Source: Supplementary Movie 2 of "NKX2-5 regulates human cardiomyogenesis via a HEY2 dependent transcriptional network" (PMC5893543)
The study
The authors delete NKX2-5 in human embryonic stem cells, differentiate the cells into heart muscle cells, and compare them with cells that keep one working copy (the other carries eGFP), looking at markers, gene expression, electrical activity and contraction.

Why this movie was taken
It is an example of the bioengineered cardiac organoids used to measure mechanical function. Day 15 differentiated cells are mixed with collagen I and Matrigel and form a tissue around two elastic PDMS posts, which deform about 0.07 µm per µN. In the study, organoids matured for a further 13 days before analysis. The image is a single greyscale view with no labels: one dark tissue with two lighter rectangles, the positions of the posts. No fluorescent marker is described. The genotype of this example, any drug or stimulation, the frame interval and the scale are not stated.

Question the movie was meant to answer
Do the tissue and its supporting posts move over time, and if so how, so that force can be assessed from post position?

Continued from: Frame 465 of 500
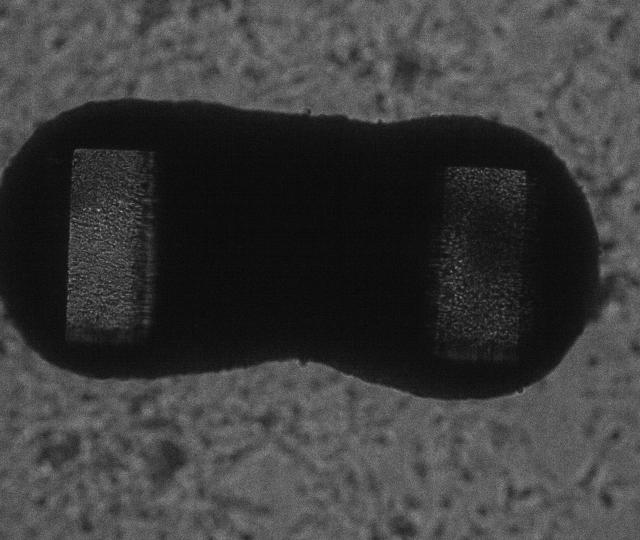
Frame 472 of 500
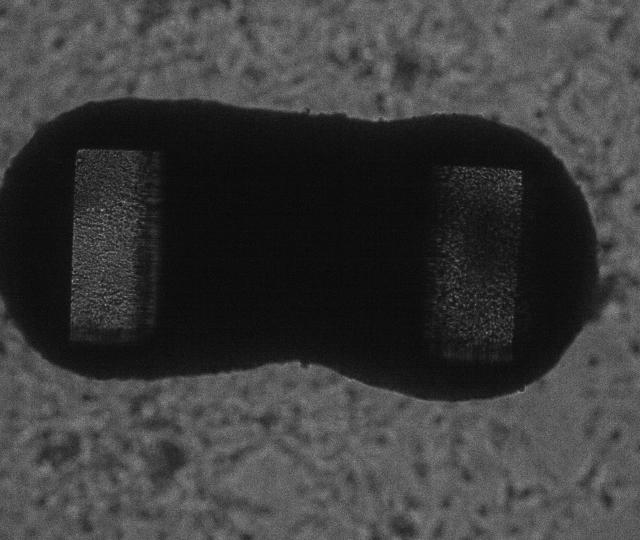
The muscle builds its early sixth twitch to nearly full shortening. Both posts keep moving inward, most quickly up to about frame 467–469 and then only edging closer. They gain a little under 2% across the interval, for a total of about 2.7% from rest. The inner strip widens on one post, the other blurs further inward and the waist thickens slightly, so the bend grows with force as before.

This largely answers the question left by the last note: the shorter rest has cost at most a percent or two of shortening, compared with earlier beats at the same delay after onset. Enough calcium had probably returned to the sarcoplasmic reticulum, and its release channels had recovered enough, for a near-normal release. As with the fifth beat, timing varied far more than contraction strength, which suggests that the variability lies mainly in what triggers the cells and not in their contractile machinery. The levelling suggests that peak force is close, but relaxation has not begun.

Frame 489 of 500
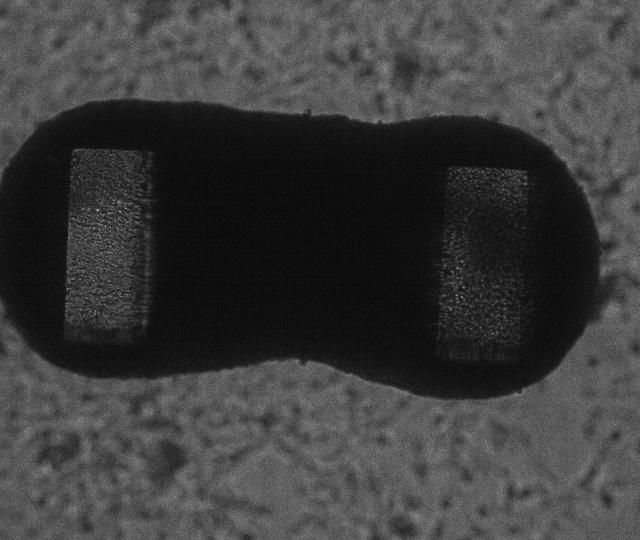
The muscle relaxes from its early sixth twitch. Both posts peak near frames 473–474, part together, fastest up to about frame 481, and only creep by the end. They regain nearly all the shortening, leaving about 0.1% of their spacing. One post's inner strip narrows, the other regains blur on its outer side, and the waist thins as the bend comes out.

The peak, just under 2.75%, falls about 1–2% short of the five beats before it, which agreed with one another to within half a percent. Both posts show the deficit. A beat that comes early is often weaker in heart muscle, because calcium release has not fully recovered, and that may be the cause here; with one early beat it remains a guess. Half the shortening is gone about 16 frames after onset, as usual, so SERCA and sodium–calcium exchange probably cleared calcium at their normal pace while the bent posts pulled the tissue back. Triggering therefore varied far more than contraction. Neither post shows a step or second shortening, so the early beat has not set off a run of rapid beats so far. A small tail remains. Even a repeat of the shortest spacing would fall after the movie ends, so a single premature beat cannot be told from lasting acceleration.

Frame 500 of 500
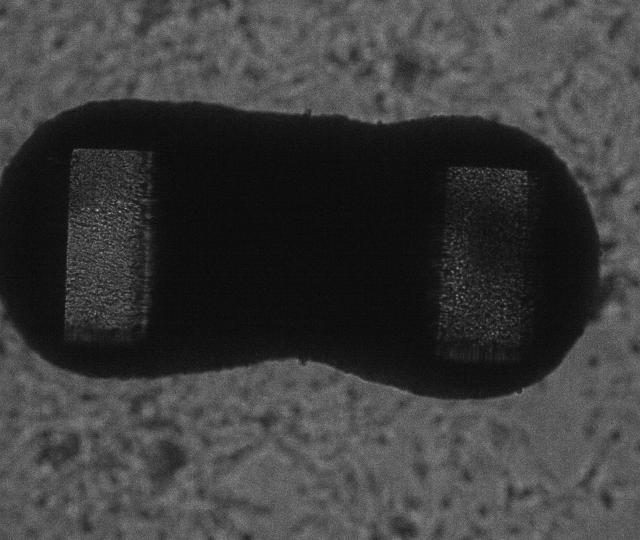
The muscle has nearly come to rest after its sixth twitch. The posts part by a trace at most, less than 0.1% of their spacing, and the only hint of this is slightly wider blur on the outer side of one post. The other post and the tissue outline hold still. This matches the small tail seen after earlier beats, when the last crossbridges are probably detaching and the matrix may still be recoiling.

No extra contraction follows before the movie ends, so the early beat caused no immediate re-firing and no visible residual shortening, although this pause is too short to rule out a faster rhythm.

Over six beats, post spacing shortened by about 2.8%, a touch less in the last, and recovered each time, while the gaps between beats fell from 102 frames through 94, 94 and 89 to about 75. Contraction was therefore much steadier than its timing, which favours spontaneous pacemaking. Post displacement can report twitch force once scale is known, but resting tension and any effect of NKX2-5 cannot be judged from this tissue alone.

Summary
This engineered heart muscle twitches as a unit against two elastic posts. An action potential probably spreads through coupled cardiomyocytes and triggers calcium release, so crossbridges form and pull the posts inward. As calcium is cleared, the bent posts help restore length.

The movie shows six twitches, with onsets near frames 8, 110, 204, 298, 388 and 463. In each, the posts move about 2.8% closer, the tissue between them thickens by roughly 1.5–2.5%, as expected if it keeps its volume, and the posts' blurred edges shift as if bending. Force builds over ten to eleven frames to a rounded peak without a plateau, and half of it is gone about 16 frames after onset; a small tail follows. This time course is nearly identical in all six beats. The tissue then rests at the same baseline, as frames 101, 200, 289 and 387 show, with frame 500 almost there.

Intervals were about 102, 94, 94, 89 and 75 frames, while peak shortening stayed within about half a percent over five beats and fell by 1–2% in the last, early one. Calcium and voltage were not imaged, so that part of the mechanism comes from general knowledge of heart muscle.

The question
Yes: the tissue and both posts move, in repeated, reversible twitches. The posts approach each other by similar amounts, then return to rest, as frames 1, 119, 289, 395 and 500 show. The still surroundings exclude drift of the dish, and the return excludes measurable lasting slippage or compaction.

The movie answers the motion question clearly, and shows that post position can report relative twitch force and its timing. It answers the force question only partly. Without a scale, displacement cannot be converted to µN, and without the unloaded post position, resting tension is hidden. The frame interval is not stated; a later published protocol for similar organoids records 500 frames over 10 s (PMC10511847), and if that applied here, beats came every 1.5–2 s and force peaked in about 0.2 s. One post travels about 9% further than the other although both should carry the same tension, so they probably differ in effective stiffness, in the height at which the tissue grips them, or in focus. Post bending is known to depend on tissue height (PMC12683227). The two posts' starting together does not measure how fast activation spreads, since one tissue pulls on both. One tissue of unstated genotype says nothing about NKX2-5.

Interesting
First, the intervals shorten from 102 to 75 frames, most sharply at the end. This could be a premature last beat or a speeding spontaneous rhythm. I am confident of the change, since the unvarying twitch duration argues against uneven frame timing, but not of its cause. Longer timestamped recordings with voltage imaging, with and without pacing or the pacemaker-current blocker ivabradine, which alters beat variability in human stem-cell-derived cardiomyocytes (PMC6773847), would help.

Second, the early beat is only 1–2% weaker, although its interval was about 15–25% shorter than those before it. Calcium stores and release channels may recover almost fully before the usual next beat. Confidence in the small deficit is fairly high, because both posts show it; confidence in the explanation is low, since this is one beat. Paced extra beats at decreasing intervals, with calcium imaging, would map recovery.

Third, the tissue's end beyond one post moves inward only about a third as far as the post itself (frames 119 and 395 against 289). The end cap may be more passive, or stretched as the post moves. The difference is consistent in every beat, but its cause is uncertain, because a bending post moves most at its tip and the cap's outline may lie at another depth. Strain mapping with embedded beads, plus sarcomere staining of the caps, would test it.

